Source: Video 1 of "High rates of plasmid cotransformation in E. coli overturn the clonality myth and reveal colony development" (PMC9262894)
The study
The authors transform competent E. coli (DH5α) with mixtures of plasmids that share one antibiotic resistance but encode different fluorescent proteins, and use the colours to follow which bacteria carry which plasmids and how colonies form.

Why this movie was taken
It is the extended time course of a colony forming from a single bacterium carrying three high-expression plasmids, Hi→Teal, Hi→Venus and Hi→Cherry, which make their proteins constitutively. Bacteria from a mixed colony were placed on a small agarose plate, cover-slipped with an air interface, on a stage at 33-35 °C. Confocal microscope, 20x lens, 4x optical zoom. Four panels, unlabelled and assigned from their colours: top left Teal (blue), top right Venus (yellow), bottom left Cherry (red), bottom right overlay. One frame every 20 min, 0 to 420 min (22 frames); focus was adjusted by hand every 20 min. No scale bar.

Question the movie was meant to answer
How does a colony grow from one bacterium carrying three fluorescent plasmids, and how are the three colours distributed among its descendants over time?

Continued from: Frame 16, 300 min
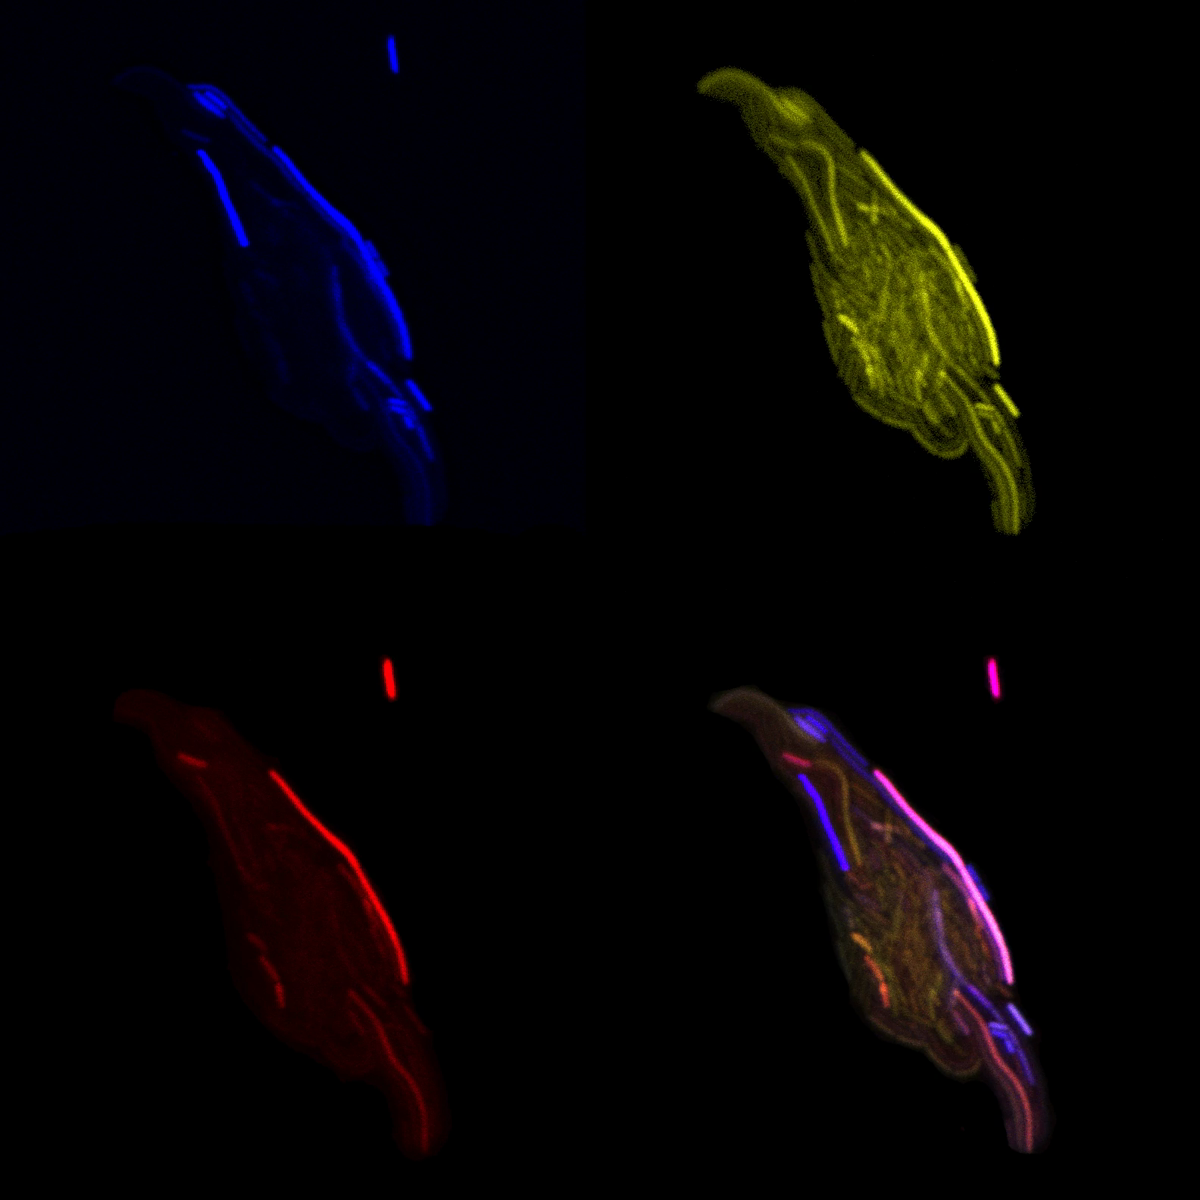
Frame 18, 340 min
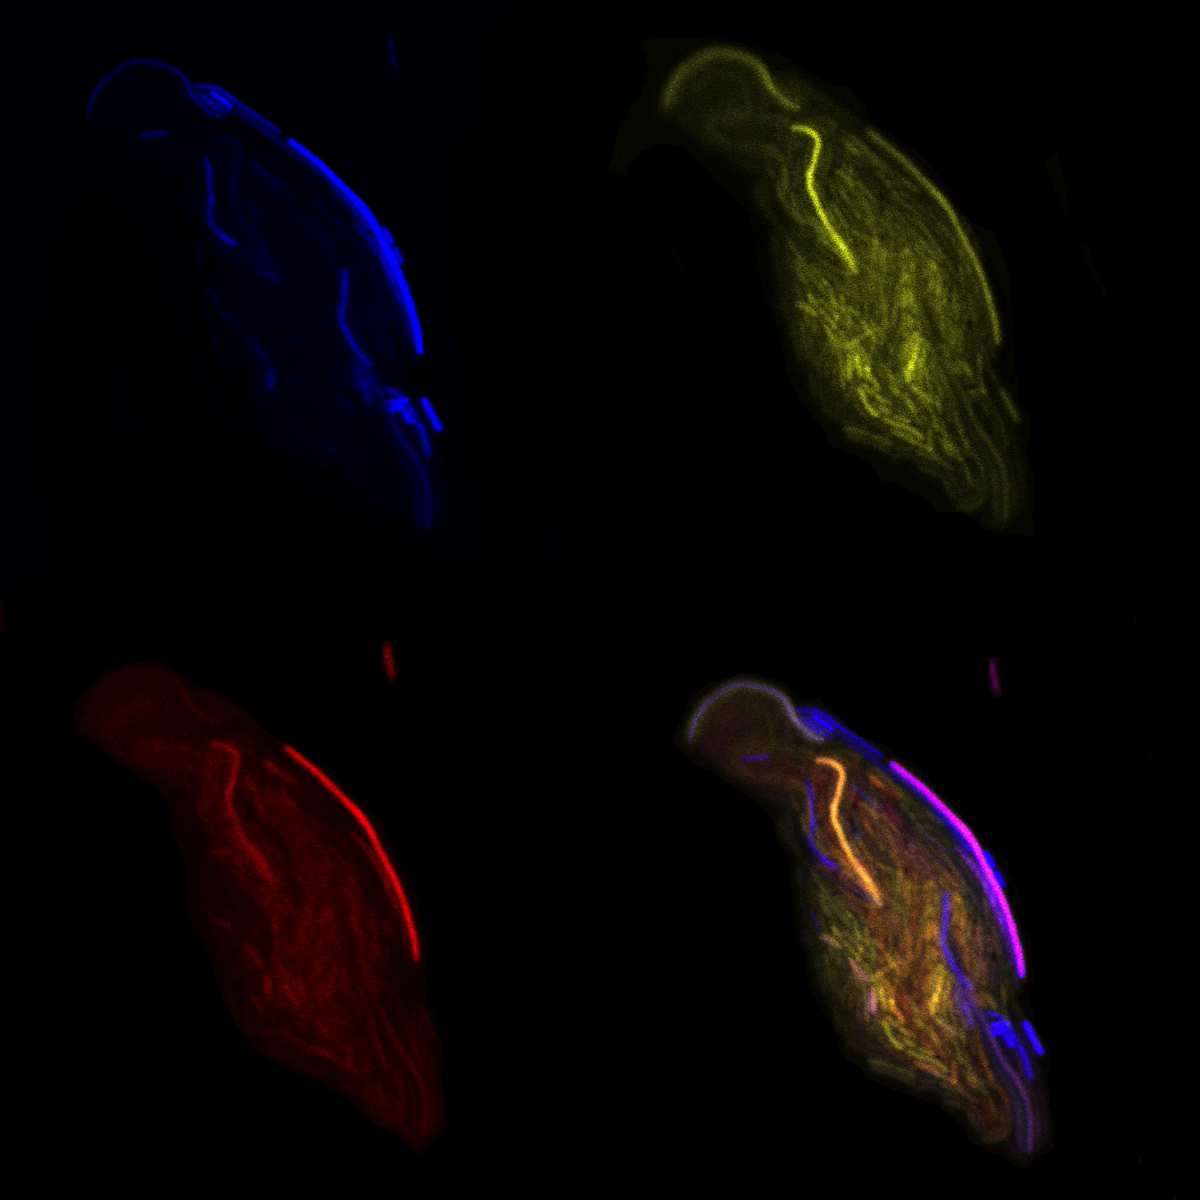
The dim, fast-growing majority is probably now building thickness as well as area. The footprint rises by about half and the colony widens by roughly a third. Its upper lobe swells most after 320 min, bowing a long Teal- and Venus-containing file around the lobe's rim. By 340 min the growing mass has closed most of the gap between the lower loop and the tail. Interior rods cross at many angles, strengthening the case for layering, probably because confined cells buckle over one another. The Teal-rich file bends progressively, as expected of a poorly growing file pushed by neighbours.

Several non-growing cells dim between 320 and 340 min, but not in the same protein. The Teal-rich file drops from saturation to well under half its Teal, the edge file loses over half its Venus but keeps its Teal and most Cherry, and the inert neighbour fades in both Cherry and Teal. Venus in the dim majority hardly changes, so a general gain change cannot explain this, and dilution is too slow. Bleaching is possible in cells making little new protein, as are leakage or, for Venus, acidification (YFP-type proteins are prone to both bleaching and pH changes [PMC5607329]); a focal shift could contribute.

Other descendants remain a mosaic of Venus-bright and Cherry-containing cells. The sinuous file beside the Teal-rich one lengthens modestly and becomes conspicuous in Venus and Cherry; new expression and better focus are both possible.

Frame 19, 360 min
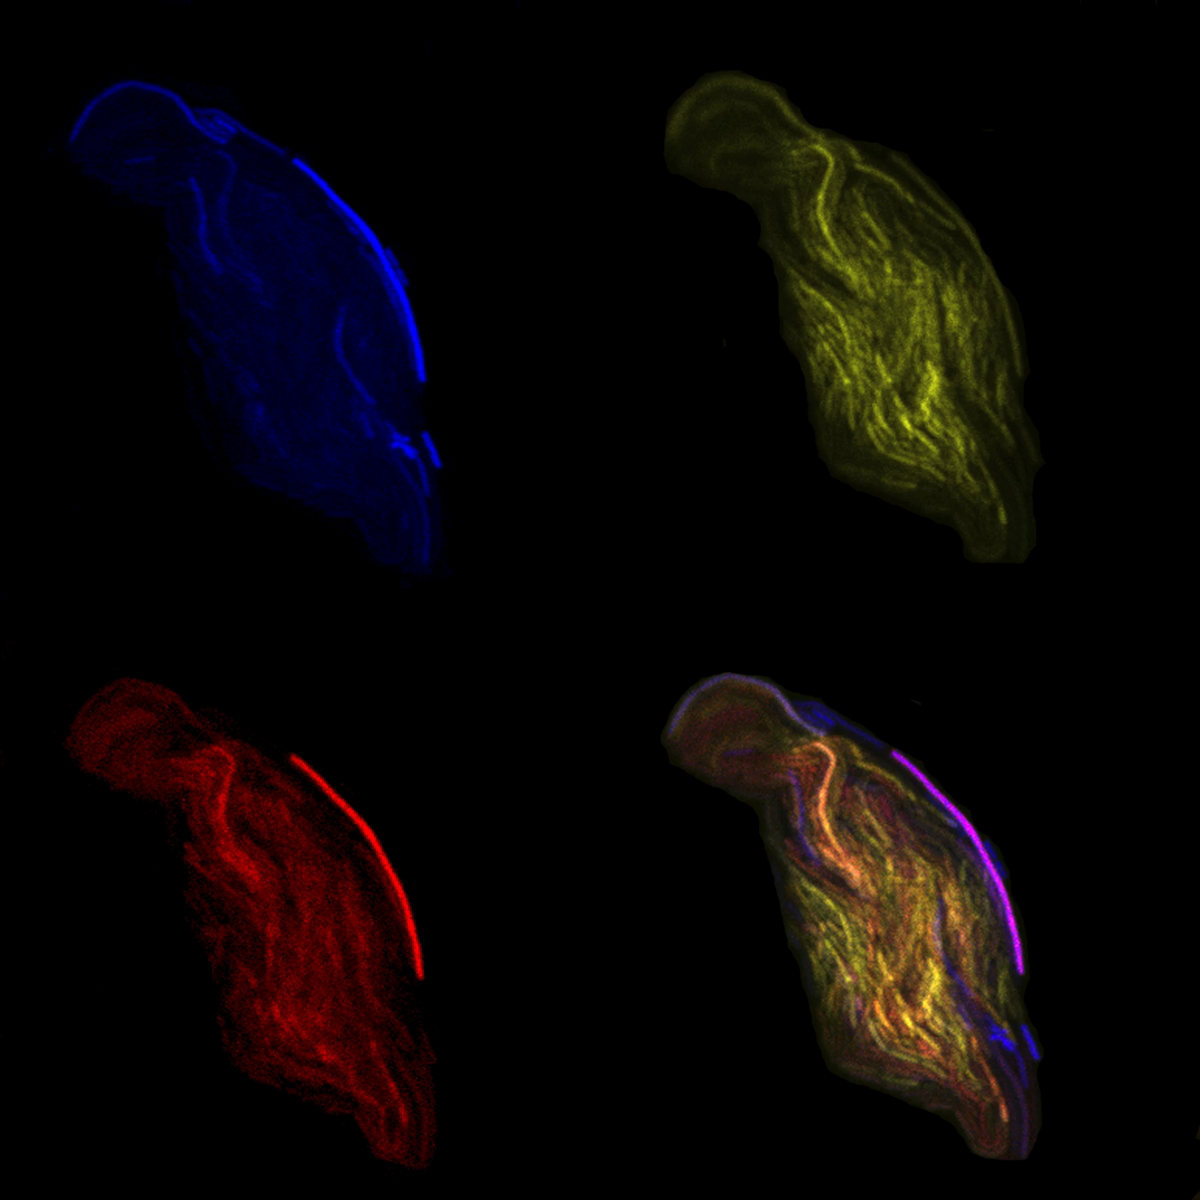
The fast-growing majority keeps filling in and probably thickening the colony, while the bright files stay nearly static. The footprint rises by about a tenth. The upper lobe broadens and shows curved rows following its rim, and the lower loop and tail merge into one blunt end. Overall length scarcely changes, so growth mainly adds width and probably layers. The edge file lengthens by only a few percent and the short Teal-bright cell not measurably, so they are still being carried passively.

Teal becomes readily detectable across the dim population, about doubling, and Cherry there also rises, while Venus is steady. The Teal-rich file does not brighten with them, so higher gain alone is an unlikely cause; more overlapping cells or a focal plane deeper in the mass would fit. Low, diluted Teal in most cells remains the simplest reading. Venus and Cherry stay intermixed rather than forming single-colour sectors, and the sinuous file loses some of its Venus prominence, which favours focus over new expression.

The edge file's Venus halves again, although its Teal and Cherry stay bright. The Cherry-rich neighbour, already faint 20 min earlier, is now gone while the colony's Cherry appears brighter, so lower gain is an unlikely cause. Lysis, bleaching, displacement or defocus could explain its loss.

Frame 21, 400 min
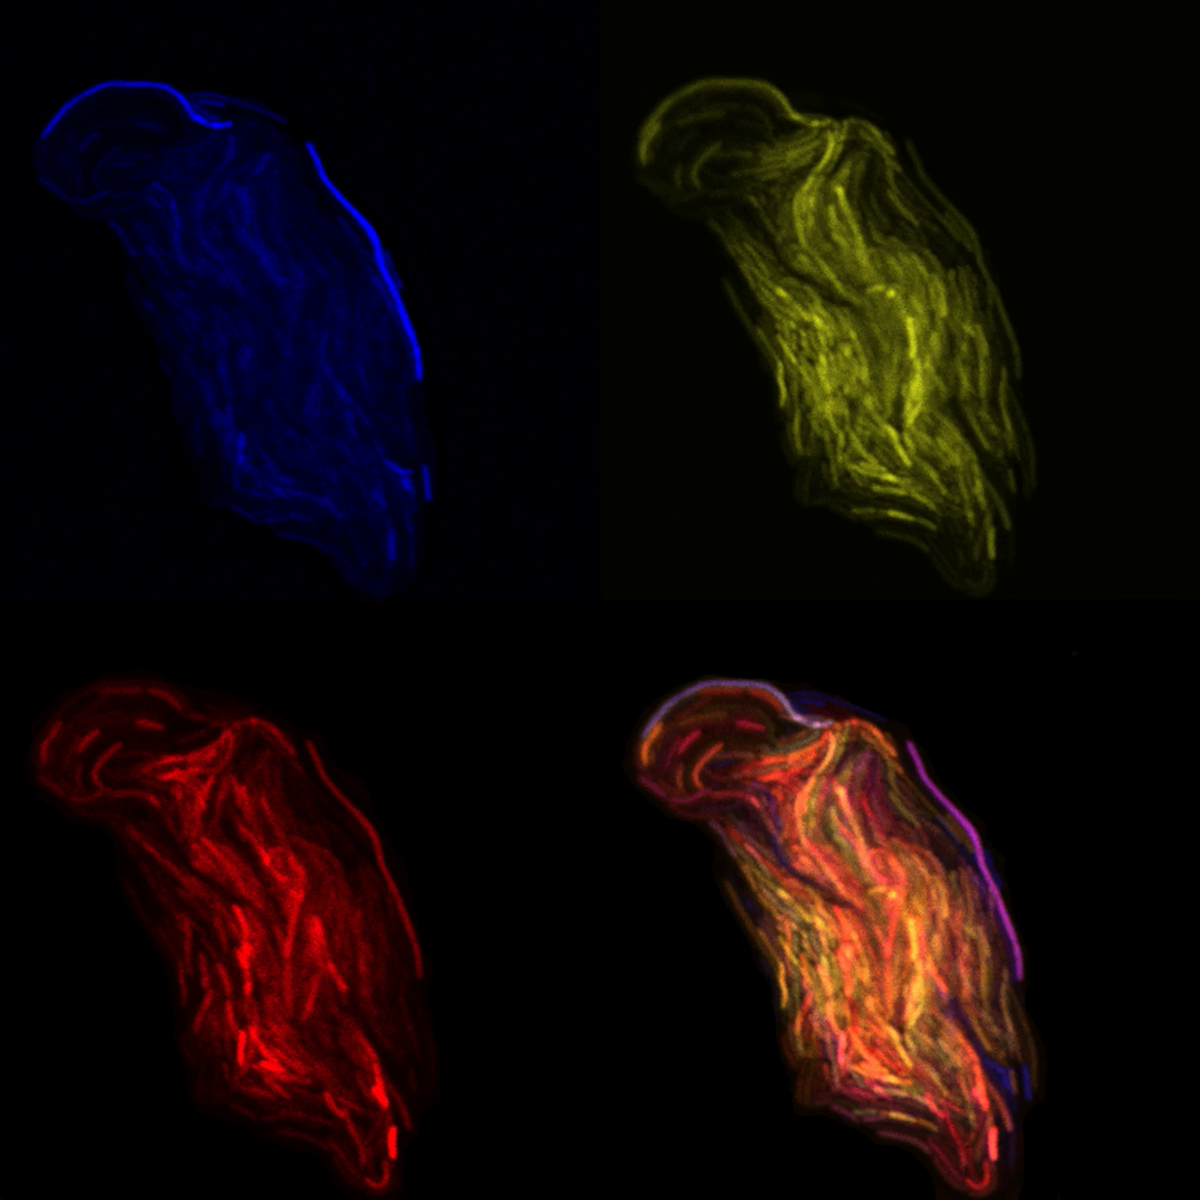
The colony is still expanding, its footprint rising by roughly a quarter to a third in 40 min. Its dim majority fills the concave flank below the upper lobe, while the lobe moves outward and the lower tip advances. The edge file barely lengthens but develops a kink, and the short Teal-bright cell slides toward the lower tip without growing, so neighbouring growth probably moves both.

The edge file loses well over half its Cherry by 380 min while interior Cherry holds steady and then rises by 400 min, so many interior cells now rival or exceed it and "dim" no longer fits them for this protein. The non-growing file cannot have diluted its Cherry that fast. With Venus already lost and Teal still bright, it seems to lose its signals one protein at a time. Growing cells keep making protein and can replace what is bleached or degraded; a stalled file perhaps cannot. A second colony from this study supports the pattern: a detached, stalled filament loses Cherry and then much Venus but keeps Teal, while the growing colony beside it stays bright in Cherry. Focus may still contribute.

Short Cherry-rich rods now stand out in the lobe and near the lower tip, among cells combining Venus and Cherry. Weak Teal is widespread. Different protein ratios still interleave at cell scale without clean single-colour sectors, consistent with unequal inheritance and mechanical mixing, but not proof of plasmid segregation.

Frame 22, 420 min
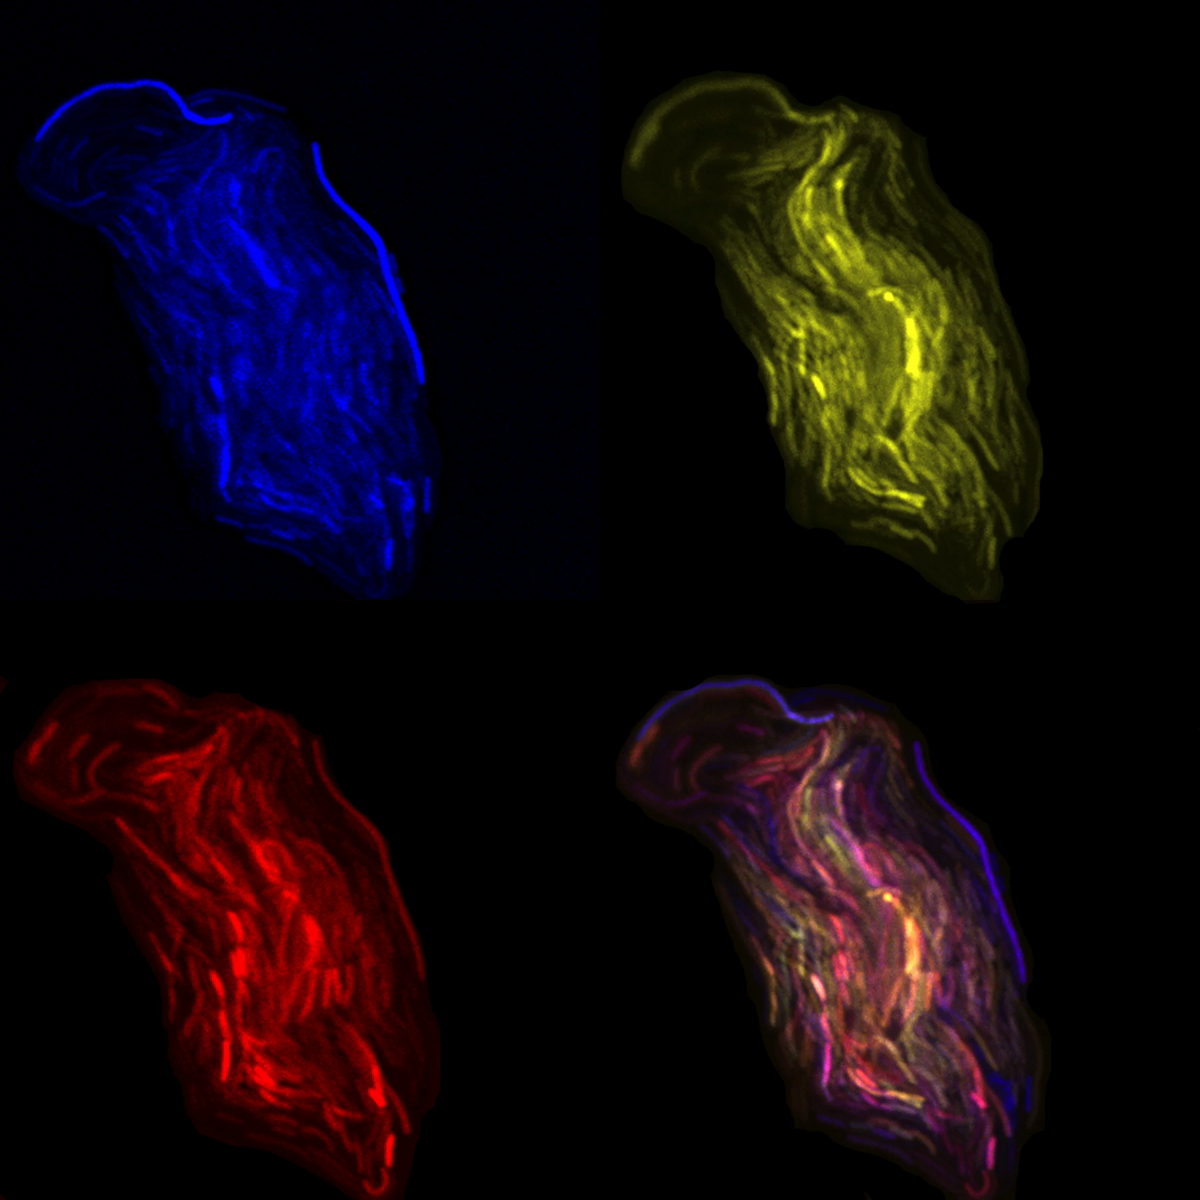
The colony ends as a still-growing mosaic. Its upper lobe pushes outward again, both flanks widen slightly and the lower tip barely advances. The edge file does not measurably lengthen but bends more sharply at its kink, so expanding relatives are probably still deforming it. It stays Teal-bright with little Venus and moderate Cherry.

Teal now stands out in many individual cells across the interior. A rise this broad within 20 min is probably partly gain or focus, but the pattern looks real: the central file brightest in Venus is not especially Teal-rich and has Cherry along only part of its length, whereas a file on the lower flank is rich in Teal and Cherry. That argues against simple bleed-through. Founder protein should by now be heavily diluted, so interior Teal most likely reflects continued synthesis, and broad Teal plasmid loss among the majority is unlikely.

Over 420 min, one lineage diversified into cells with different protein ratios, intermixed without clean single-colour sectors. Uneven plasmid inheritance could explain this, but expression, growth rate and focus contribute, and complete loss of any plasmid remains unshown.

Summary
A bent founder containing Teal, Venus and Cherry (0 min) grows into a crowded colony whose relatives differ in protein ratio and growth rate. By 60 min it has become a folding chain, and by 120 min a raft of parallel cells with visibly different Teal:Venus ratios. From about 180 min, dim cells multiply while several bright files hardly lengthen. The dim majority fills a bulge by 300 min and passively bows or displaces the slow files. By 360 min, crossing rods suggest layering, and an upper lobe has swollen outward. From 340 min several non-growing cells fade, each in particular proteins. At 420 min the colony is an interleaved mosaic, still expanding slightly.

Constitutive plasmids supply the proteins, while growth dilutes them. High-copy ColE1-type plasmids without active partitioning are shared out at random [PMC3902917], so if these plasmids behave likewise, unequal inheritance probably contributes to the differences, alongside expression noise and growth rate. Plasmid burden may slow the bright cells. The majority carried low but detectable Teal at 240 min and clear Teal at 420 min, so broad Teal plasmid loss is unlikely. Focus, gain and saturation limit comparisons over time.

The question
Partly answered. The colony's growth is clear: founder, chain, raft, then probably multilayered mass (0, 60, 120 and 360 min), with a fast-growing majority producing most of the expansion. All three proteins persist in the lineage to 420 min. Their ratios differ between adjacent relatives from 120 min, and strongly by 300 min, yet the final colony has no clean single-colour sectors. Other movies of the study show much larger growths with folded ribbons of different colours, so sorting may become visible only at a larger scale, though I cannot tell how those began.

This movie does not show which plasmids each descendant carries. Stable protein can outlast plasmid loss, individual lineages cannot be followed through the crowded interior, and focus and channel brightness change. Random plasmid segregation is therefore consistent with these frames but not demonstrated.

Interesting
1. Bright files stall while dim relatives proliferate (180-420 min). High plasmid burden could slow growth, or arrested cells could simply accumulate protein. I am confident of the growth difference, not its cause. Single-cell tracking with plasmid counting, and weak-promoter controls, would separate these.

2. The edge file loses over half its Venus between 320 and 340 min and over half its Cherry between 360 and 380 min, while Teal stays bright. It barely grows, so dilution fits poorly, and interior cells do not dim with it, so general gain does too. A stalled filament in a second colony also loses Cherry and Venus but keeps Teal. Bleaching without replacement, proteolysis or changed internal conditions could explain it; I am moderately sure the loss is real, not of its cause. Fixed-gain z-stacks, a viability dye and an unexposed control would test it.

3. The colony stays elongated and its cells buckle, loop and cross rather than form sectors (300-420 min). Confined growth may mix relatives and so disguise inheritance patterns. I am moderately sure. Lineage tracking in three dimensions, at varied agarose stiffness or in single-layer chambers, would test this.

